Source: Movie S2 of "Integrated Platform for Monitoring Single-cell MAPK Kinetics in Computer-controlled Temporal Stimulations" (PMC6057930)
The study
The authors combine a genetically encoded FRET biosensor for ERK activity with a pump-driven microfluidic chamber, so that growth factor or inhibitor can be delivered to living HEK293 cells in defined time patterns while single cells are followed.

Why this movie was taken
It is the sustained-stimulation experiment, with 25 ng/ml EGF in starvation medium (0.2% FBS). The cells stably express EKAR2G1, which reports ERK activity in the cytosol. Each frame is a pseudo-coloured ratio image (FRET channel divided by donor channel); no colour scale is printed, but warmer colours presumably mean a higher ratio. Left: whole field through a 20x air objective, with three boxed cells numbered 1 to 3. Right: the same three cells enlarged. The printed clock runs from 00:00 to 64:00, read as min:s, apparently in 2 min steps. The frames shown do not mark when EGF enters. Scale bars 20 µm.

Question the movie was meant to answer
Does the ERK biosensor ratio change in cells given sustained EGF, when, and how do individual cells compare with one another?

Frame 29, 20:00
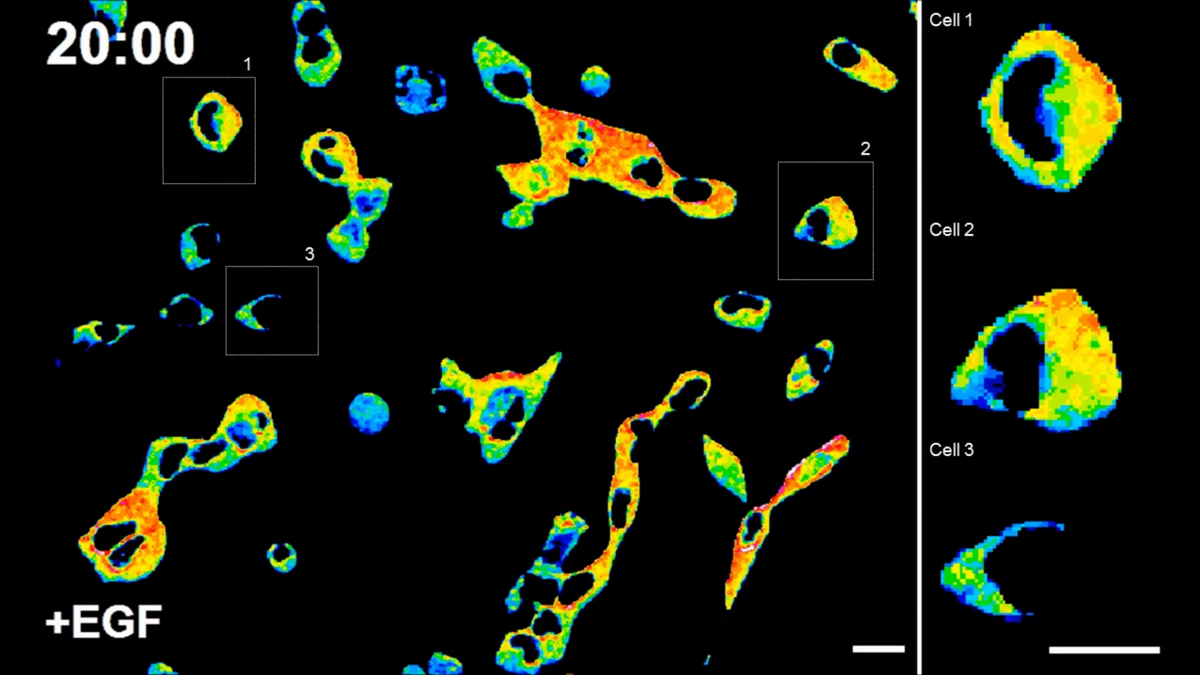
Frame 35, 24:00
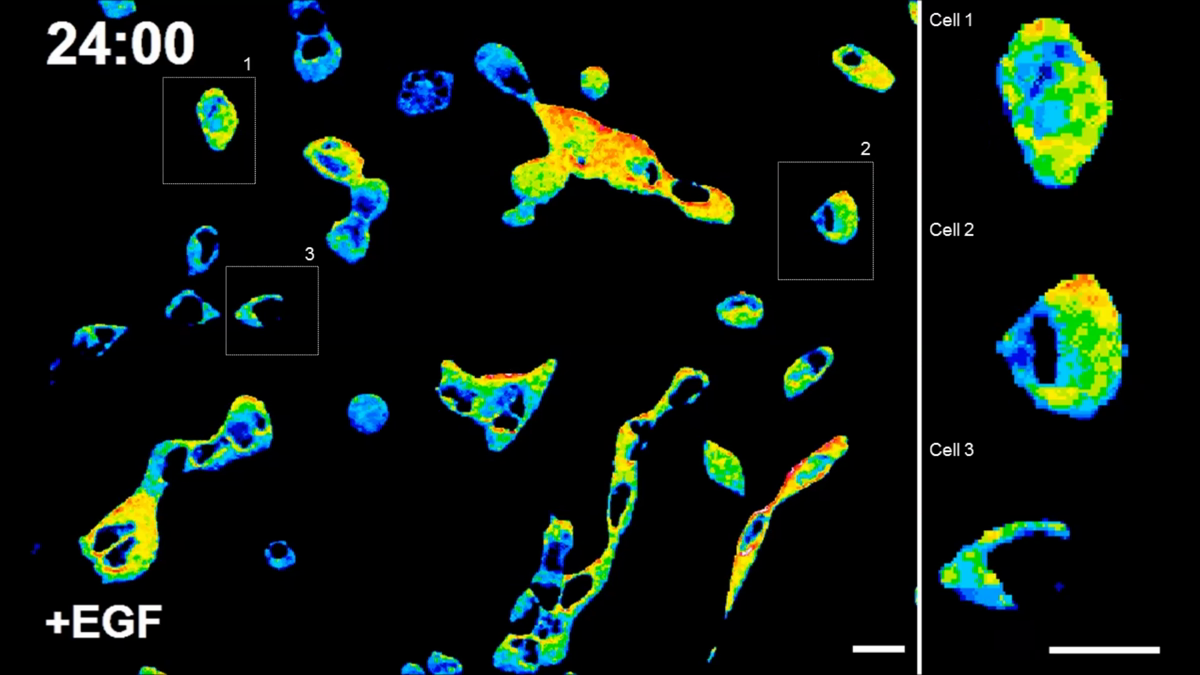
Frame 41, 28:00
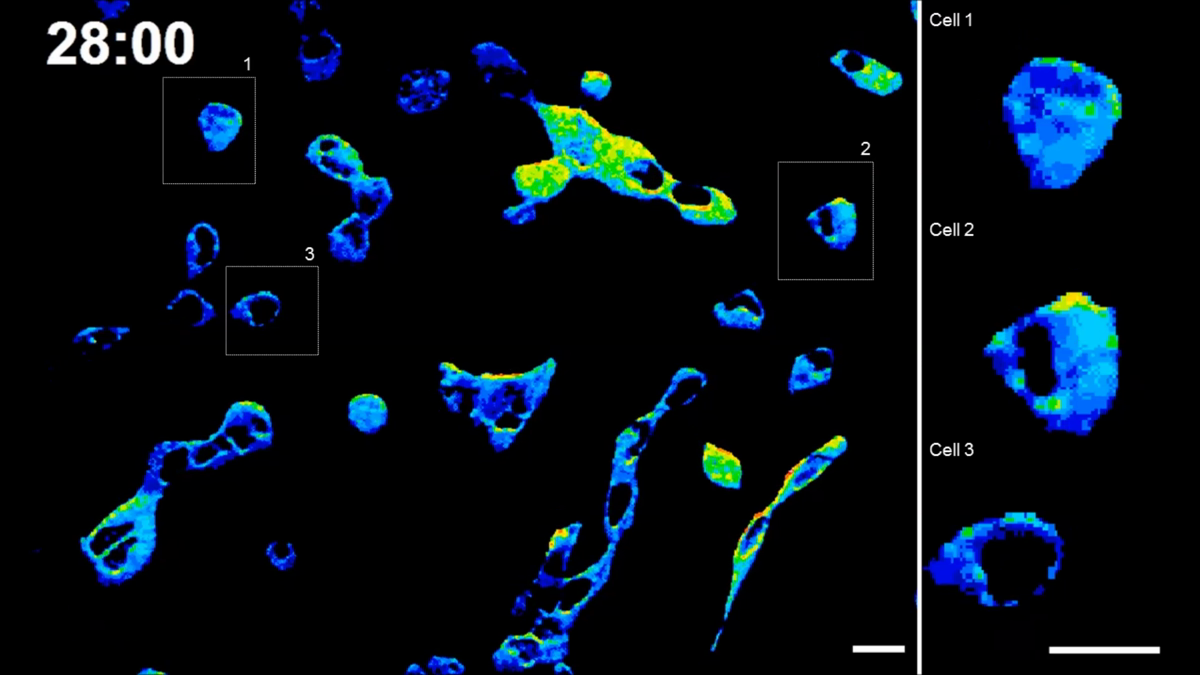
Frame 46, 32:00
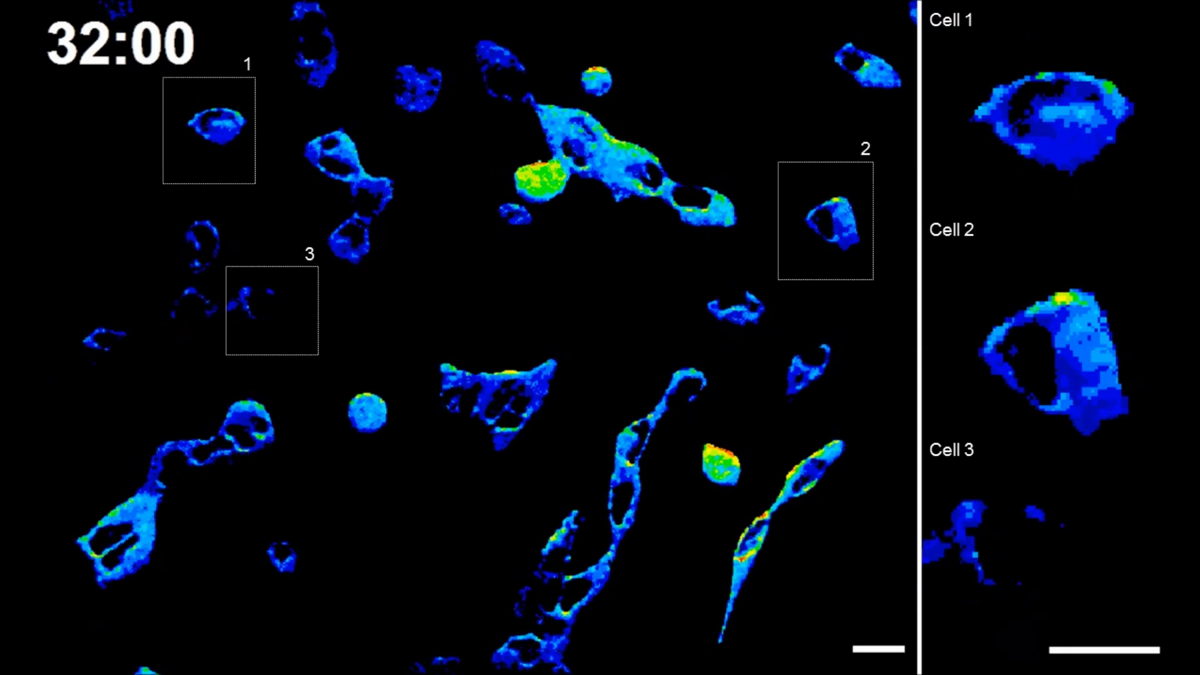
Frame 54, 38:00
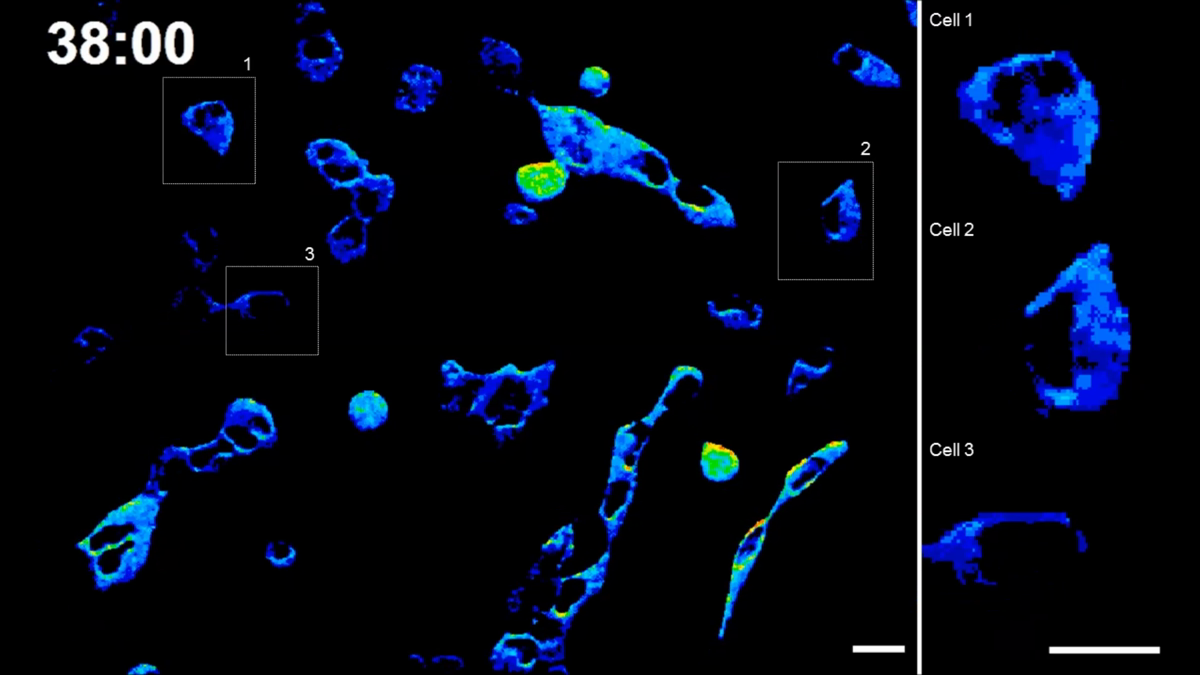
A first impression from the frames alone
The movie labelled sustained EGF behaves like a short pulse. Seen: +EGF is printed at 20:00-26:00 and gone at 28:00. Most cells rise in one 2 min step, decline nearly together, reach their own baselines by about 32:00 and show no later shared wave. Established: brief EGF gives uniform desensitisation in PC-12 cells, while sustained EGF gives mixed responses (PMC4670727). Inference: brief exposure, or exchanged movie files, is likelier than adaptation to constant ligand. The decline starts while the mark is still on, so feedback may contribute or the mark may not match ligand arrival and loss.

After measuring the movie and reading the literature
Sustained-EGF movie is really the EGF pulse movie
The movie labelled as constant growth factor almost certainly shows a brief dose, because the first three of the four movie files do not fit their captions and the true constant-dose movie is the one listed as Movie S1.

What cannot be tested comes first: no pump log, dye trace or printed still exists for this exact field, so its identity rests on elimination and on the shape of the response.

Cells given a growth factor briefly switch ERK on and off almost together. Cells left in it drift apart, some fading and others staying active. The movie listed as 'sustained EGF' shows the first pattern, and the likely reason is ordinary: the movie files and captions are out of step.

The observation holds. There are 33 distinct images two minutes apart, with +EGF marked at 20-26 min only. In the 19 of 21 regions that respond, the colour index goes from 0.01 to 0.97 of peak between 18 and 20 min and is 0.04 at 30 min. At every later time tested, 0 of 19 exceed a quarter of peak. The decline is not smooth: 18 of 19 fall at 22 min and rise at 24. A non-responding round ball dips as well (0.17, -0.01, 0.13; baseline SD 0.007), which suggests a faulty image. Two small objects do not follow that pattern, so this is probable only.

The other files point to the cause: 2 of the 3 opened contradict their captions. The file captioned dextran shows cells under EGF to 64 min, in what is by eye the field and boxed cells of Fig 1C,E. The file captioned 3-minute pulse holds only red dye fronts. The fourth file fits its caption. By elimination this file is the pulse.

Measured identically, the sustained movie has 13 of 26 regions above a quarter of peak at 40 min, against 0 of 19 here, so the method can see prolonged activity. The traces also resemble Fig 2C,D and the 3-minute panel of Fig S3, not Fig 2A,B.

Evidence that fits less well: the mark lasts 6-8 min, not 3. The movie rises in one step where the figures take two. Fast-adapting regions overlap, with 12 of 26 sustained regions below a quarter of peak at 36 min, and by 64 min the movies barely differ (p=0.052). Each condition is one field. These points leave the pulse length and clock uncertain; they do not undo the caption mismatch.

Untested: who misordered the files, when ligand arrived and left, whether feedback contributes, and whether the flat +6 to +8 min step in Fig S3 is a replaced 22:00 image.

The synchronous pulse response is the paper's own result and was already known in PC-12 cells (PMC4670727). The first reader's suspicion of a brief exposure or exchanged files is supported; no new biology remains.

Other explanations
1. Truly sustained EGF with rapid adaptation: about 1%. For: many sustained-movie regions also adapt fast (12 of 26 below 25% at 36 min). Against: the mark goes off at 28:00, 2 of 3 other files contradict their captions, and at 36 min 0/19 here versus 14/26 in the sustained movie are above 25% of peak (MWU p=0.0005; spread, Levene p=4e-6; one field each, regions not independent).
2. Sustained experiment, correctly filed, with delivery failing early: about 1%. For: no pump log excludes it. Against: the caption mismatch makes it unnecessary.
3. A longer pulse than 3 min, such as 10 min: about 2%. For: the mark lasts 6-8 min. Against: in the Fig S3 10-minute 25 ng/ml panel the mean is still raised at +16 min; here the mean is at baseline 10-12 min after the 20:00 peak, though the clocks do not align exactly.
4. The whole rise and fall is optical: below 1%. Against: the round ball does not rise at 20:00 while its neighbours do. The 22:00 dip alone is probably an imaging or ratio fault, on one clean non-responder and with two objects that do not follow it.
5. Negative feedback contributing to the early fall: not exclusive and untested; the mark's timing is too loose to use the decline under it as evidence.

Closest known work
Nearest: PMC6057930 (source, opened), same experiment and result in Fig 2C,D and Fig S3. Next: PMC4670727 (opened, passages): in PC-12 cells with EKAR2G, 3' or 10' EGF pulses give a robust ERK peak that immediately adapts homogeneously, unlike the mixed response to sustained EGF; differs in cell line. PMC6864398 (opened, passages): 3', 10' and 60' EGF, NGF and FGF2 pulses in PC-12; cites homogeneous pulse responses. Nothing biological is left as new; only the file-order mismatch is unreported in what I read. One search for a correction found none, which does not prove none exists.

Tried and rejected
The first pass sampled single-frame states one frame late; redone with the last frame of each state. A script failed on an unsupported option and was rerun. An ERK rebound at 24 min was judged unlikely because a clean non-responder dips at 22 min too, but this is not settled: two small objects do not follow. The late-wave test gave 0.02 here and 0.00 in the sustained movie, so it does not separate the movies and had no positive control. Early spread does not separate them clearly either (Levene at 30 min p=0.066). My first version called the two small objects weak dips; on rechecking the values that was wrong and is corrected. The +EGF mark was not used as a ligand clock.

